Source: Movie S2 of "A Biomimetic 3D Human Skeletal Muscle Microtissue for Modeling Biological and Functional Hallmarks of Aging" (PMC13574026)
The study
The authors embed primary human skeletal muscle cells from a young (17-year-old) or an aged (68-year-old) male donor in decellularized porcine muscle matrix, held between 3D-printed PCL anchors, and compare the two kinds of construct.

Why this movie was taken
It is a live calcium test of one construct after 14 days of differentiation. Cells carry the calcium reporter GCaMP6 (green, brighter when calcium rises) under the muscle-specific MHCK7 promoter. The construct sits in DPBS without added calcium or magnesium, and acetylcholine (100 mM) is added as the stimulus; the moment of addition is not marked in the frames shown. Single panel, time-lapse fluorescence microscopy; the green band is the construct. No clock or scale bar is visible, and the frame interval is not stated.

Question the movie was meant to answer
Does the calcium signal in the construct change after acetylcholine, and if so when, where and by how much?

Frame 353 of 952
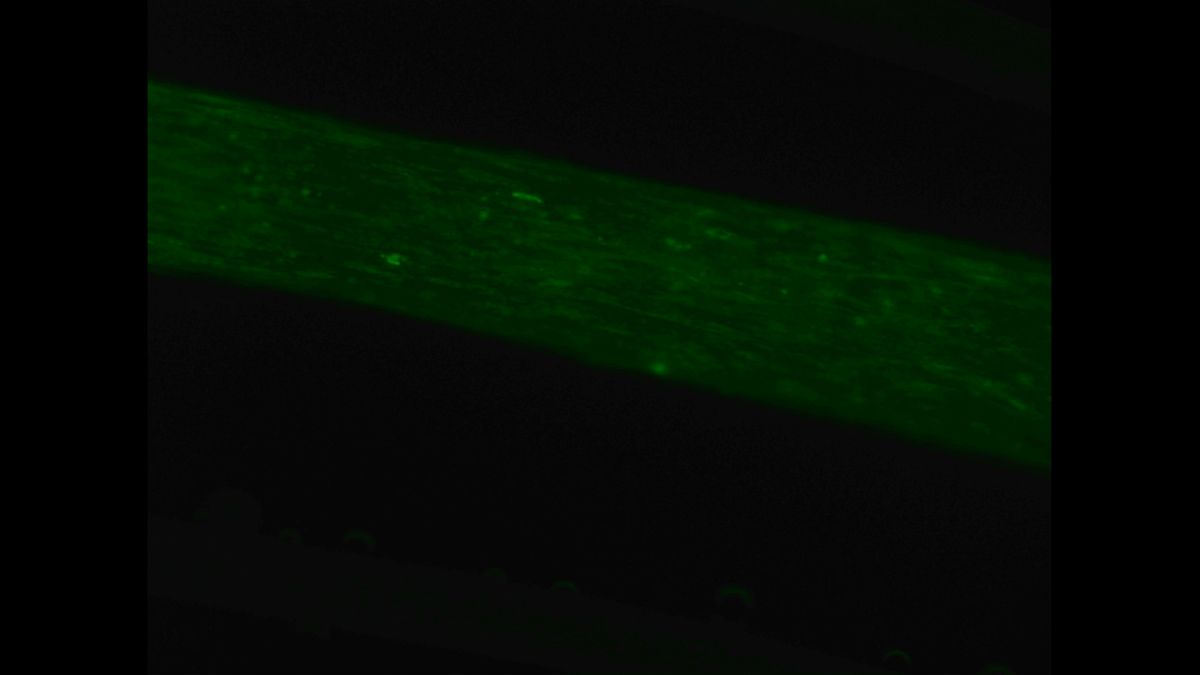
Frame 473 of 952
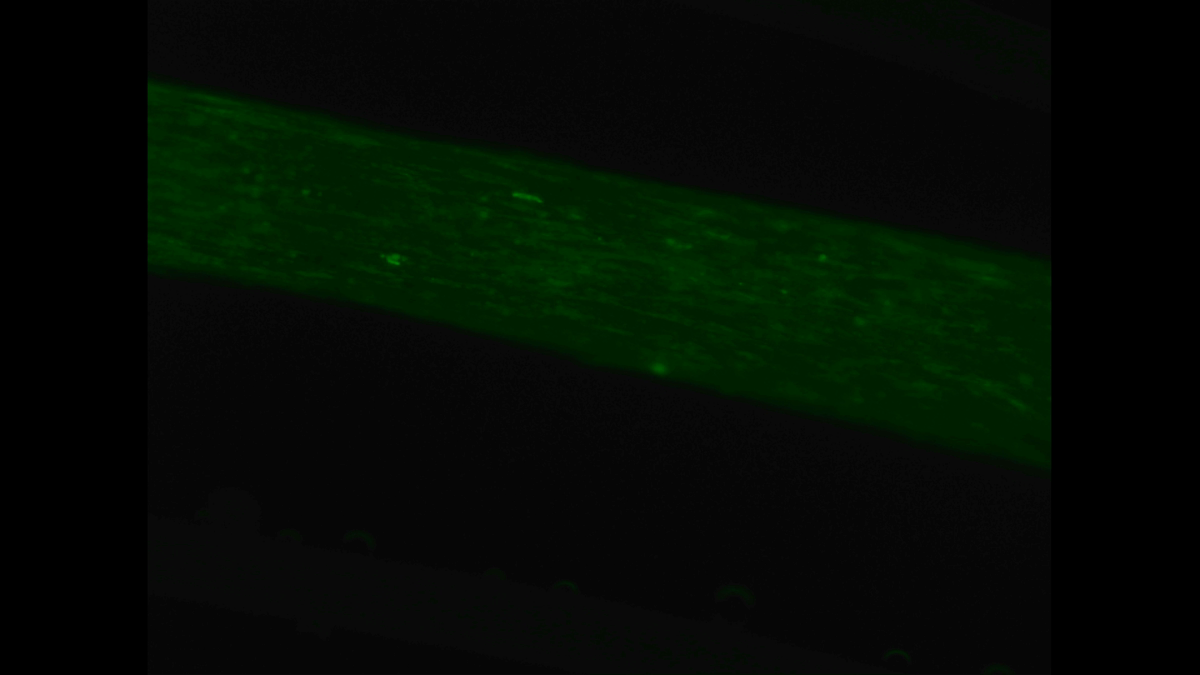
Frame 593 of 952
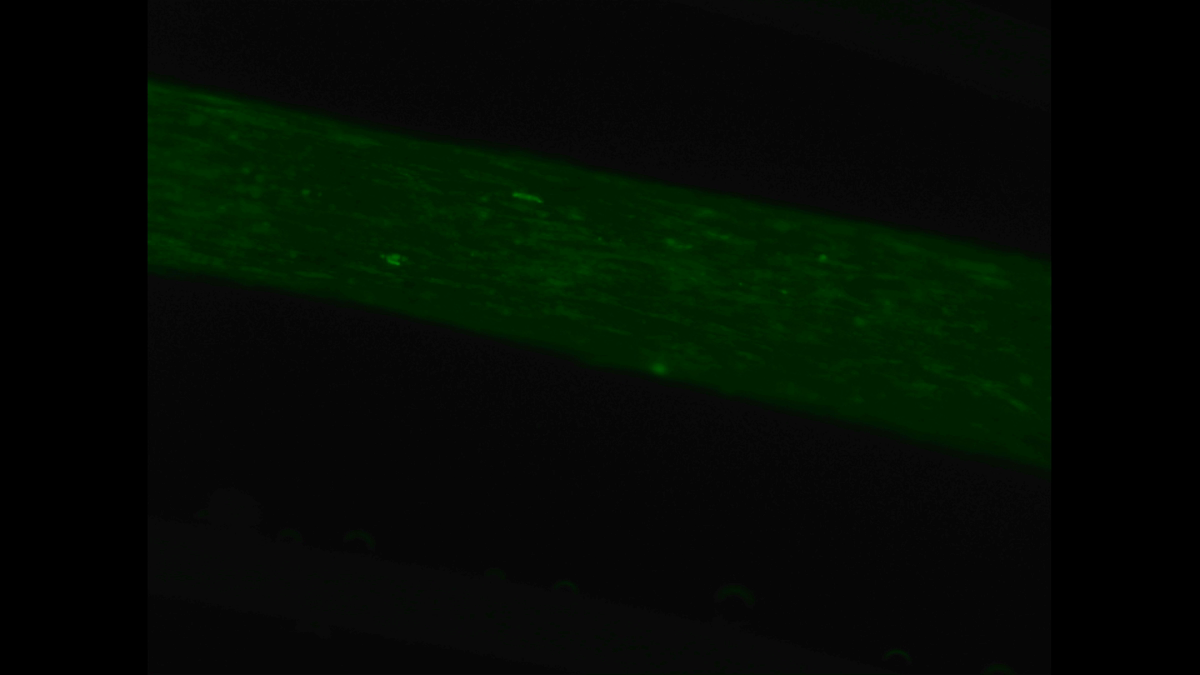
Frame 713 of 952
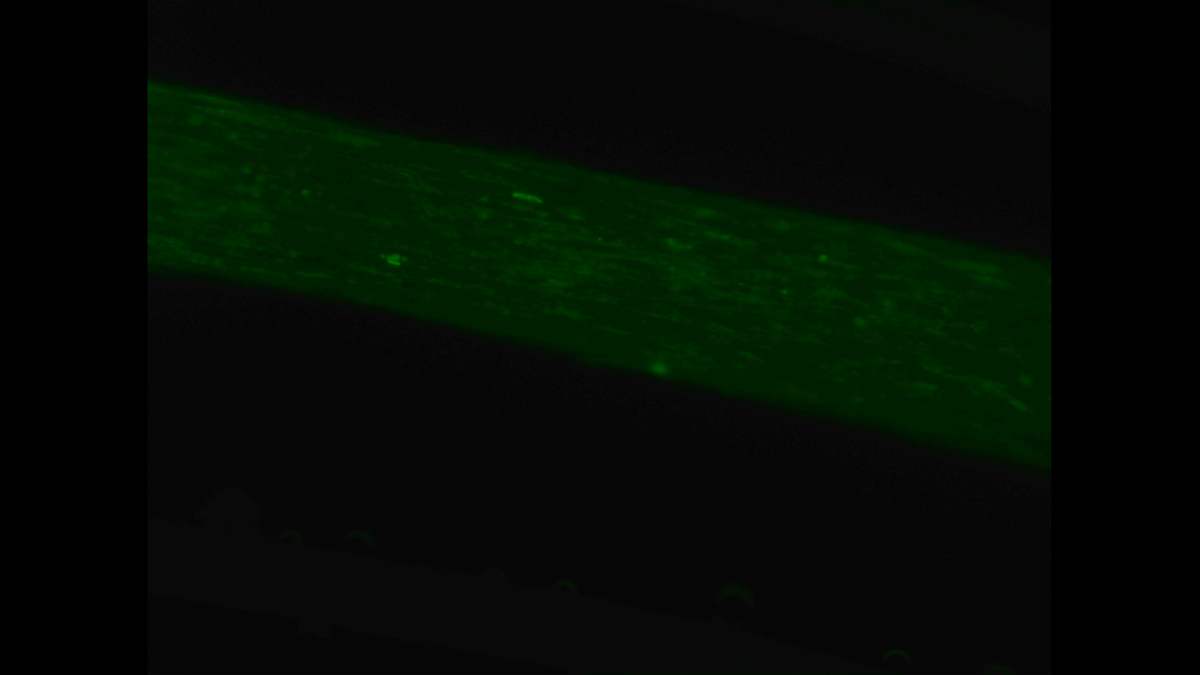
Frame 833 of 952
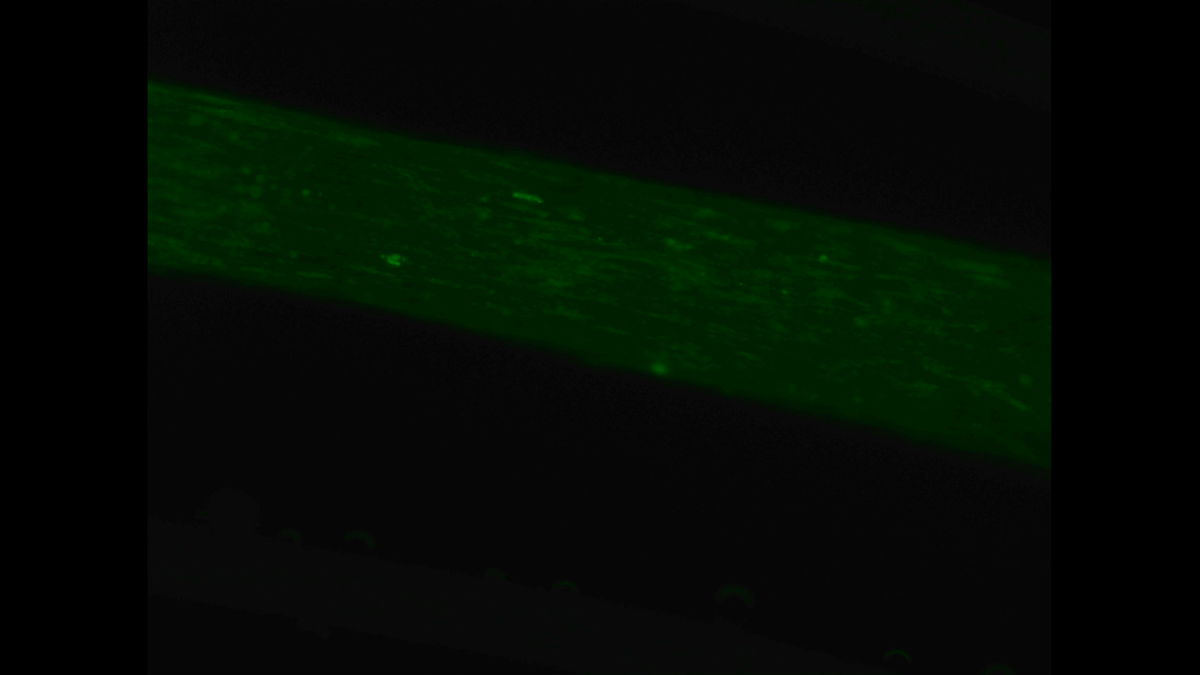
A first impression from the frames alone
Two cells run damped calcium rhythms that fade differently: one keeps its period, the other slows. Noted peaks of the thin cell near the early end (about frames 373, 435, 497, 553, 611, 669, then a weak rise in 725-749) are spaced about 56-62 frames until the last, while the later peaks shrink. Those of the far-end myotube (about 343, 423, 507, 613) are spaced about 80, 84 and 106, with a smaller last peak before it goes silent. Elsewhere, period often follows agonist or IP3 drive, while amplitude follows store content and release-channel availability. My inference is that the first cell loses releasable calcium under steady drive, while the second loses drive. Slow cycling is not what simple nicotinic depolarization through Cav1.1 and RyR1 predicts under constant agonist, so IP3 signalling, possibly through muscarinic receptors on less mature cells, deserves a test. Only two cells and few cycles support the contrast.

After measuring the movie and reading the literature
Muscle cells pulse with calcium, then fall silent
In one lab-grown strip of young human muscle filmed after acetylcholine, eleven spots pulse slowly with calcium and then go quiet; the two singled out do fade differently, but the other nine fill the range between and around them, so two kinds of cell are not shown.

Three tests that a causal claim needs could not be run: a recording before acetylcholine, restoration of outside calcium, and receptor or release-channel blockers. The apparent pre-stimulus title clip is late footage, about frames 783-939, matched by its noise in 20 of 20 samples. Acetylcholine as the cause is thus untested.

What is seen is solid for the two named cells. This is the young strip. As the mass response decays, the thin left-hand cell fires eight times, at intervals of 64, 65, 59, 58, 58, 56 and 68 frames. Its swing first grows, then shrinks to two thirds by frame 670 while the interval holds. The right-hand myotube fires at 348, 428, 508 and 610, intervals 80, 80 and 102, and its last swing is less than half its largest. Surrounding tissue has no rhythm and the image moves by half a pixel at most.

The contrast is real for the pair but narrow. The myotube's slowing is one interval of three. The thin cell quickens slightly, then its last interval is also long, by 2.2 SD. I kept 11 of 14 automatically found spots; 9 of 150 candidates had four or more peaks against 0 of 400 random spots. In 11 of 11 the rhythm gives way to quiet. Their last-to-earlier interval ratios run 0.87 to 1.65 with no evident gap; eight exceed 1.1, two fall below 1. The chosen cells are 1.13 and 1.27. Interval change and amplitude loss are uncorrelated. There is no overall common phase, but 4 of 55 pairs correlate above 0.5, so some spots may be linked or overlap.

That one cell loses stored calcium and the other loses drive cannot be read from this. Store refilling also helps set the interval. Poor refilling in calcium-free DPBS is the economical guess for the fading, with precedent in submandibular cells; pancreatic acinar cells are a counterexample, and the initial growth in swing also speaks against simple depletion. IP3 and nicotinic routes both stay open.

The aged strip shows mostly late single rises, but 5 of 150 candidates there have three or more peaks and two cells pulse before the mass response. I claim no age difference, and spontaneous activity remains a serious rival.

The paper's text and supplement report no rhythm; Figure 5, which shows this experiment, could not be opened. The nearest preparation, human myobundles with the same reporter (PMC4337710), reports bulk responses in the passages I read. Only the setting would be new.

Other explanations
Probabilities overlap, as triggers and release routes are not exclusive.
1) E loses store and F loses drive, as two mechanisms: about 5%. For: E held 56-58 while shrinking; F went from 80 to 102. Against: one cell each; ratios 1.13 and 1.27 lie inside a spread of 0.87-1.65.
2) Gq/IP3 drive, muscarinic or purinergic: about 30%. For: slow cycling; IP3 receptor signals exist in myotubes. Against: there ATP gave the IP3R signal and carbachol the RyR1 one; curare significantly reduces the ACh response in human myobundles. Untested here.
3) Nicotinic depolarization with RyR1/SERCA cycling and desensitization: about 30%. For: curare effect. Against: does not by itself set a slow clock (inference). Untested here.
4) Spontaneous activity, divalent-free hyperexcitability or osmotic stress from nominal 100 mM ACh: about 30%. For: no baseline; aged spots (425,337) and (971,298) make plateaus before the mass rise. Against: young rhythms follow the mass response and stop within the movie, though washing and light exposure could do the same.
5) Imaging artefact for E and F: under 3%. For the weakest of the other nine spots, mixed pixels or neighbour overlap remain possible.

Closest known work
Nearest by preparation: PMC4337710 (opened, passages): human primary myobundles, same MHCK7-GCaMP6 reporter, ACh bolus (10 mM in text, 100 mM in legend), response reduced by curare, in Tyrode's solution; spontaneous calcium transients are also mentioned. Same assay; the passages read give bulk transients, not per-cell damped rhythms.
Nearest by phenomenon: PMC5617444 (opened, passages): ACh-evoked oscillations are not sustained without outside calcium in submandibular cells, but are in pancreatic acinar cells. PMC4705955 (opened, passages): agonist-evoked oscillations run down without calcium entry.
PMC6005141 (opened): IP3R and RyR1 signals in myotubes; no passage matched oscillation. PMC13264364 (opened): cholinergic calcium imaging of human myotubes with 3-min baselines; none matched oscillation. PMC9007940 (abstract only): muscarinic-evoked oscillations in human oligodendrocyte progenitors.
What is left as new: only the setting, per-cell rhythms that fade at differing pace in a 3D human muscle strip.

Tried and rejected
Motion and field brightness as source of E and F. Title segment as baseline: it is reused late footage. Two classes of fading cell: no evident gap in 11 ratios, though 11 is too few to exclude them. A young-versus-aged difference in rhythms: withdrawn, since random-spot rates are 1 and 3 of 400 and the aged strip has repeated events. Complete independence of the spots: withdrawn, 4 of 55 pairs correlate above 0.5. Median-ring background made integer steps and false peaks; replaced by mean-ring. Seconds per frame: the young peak suggests about 0.5 and the aged about 0.2, so no seconds are claimed. A check failed with a syntax error. Figure 5 could not be opened.

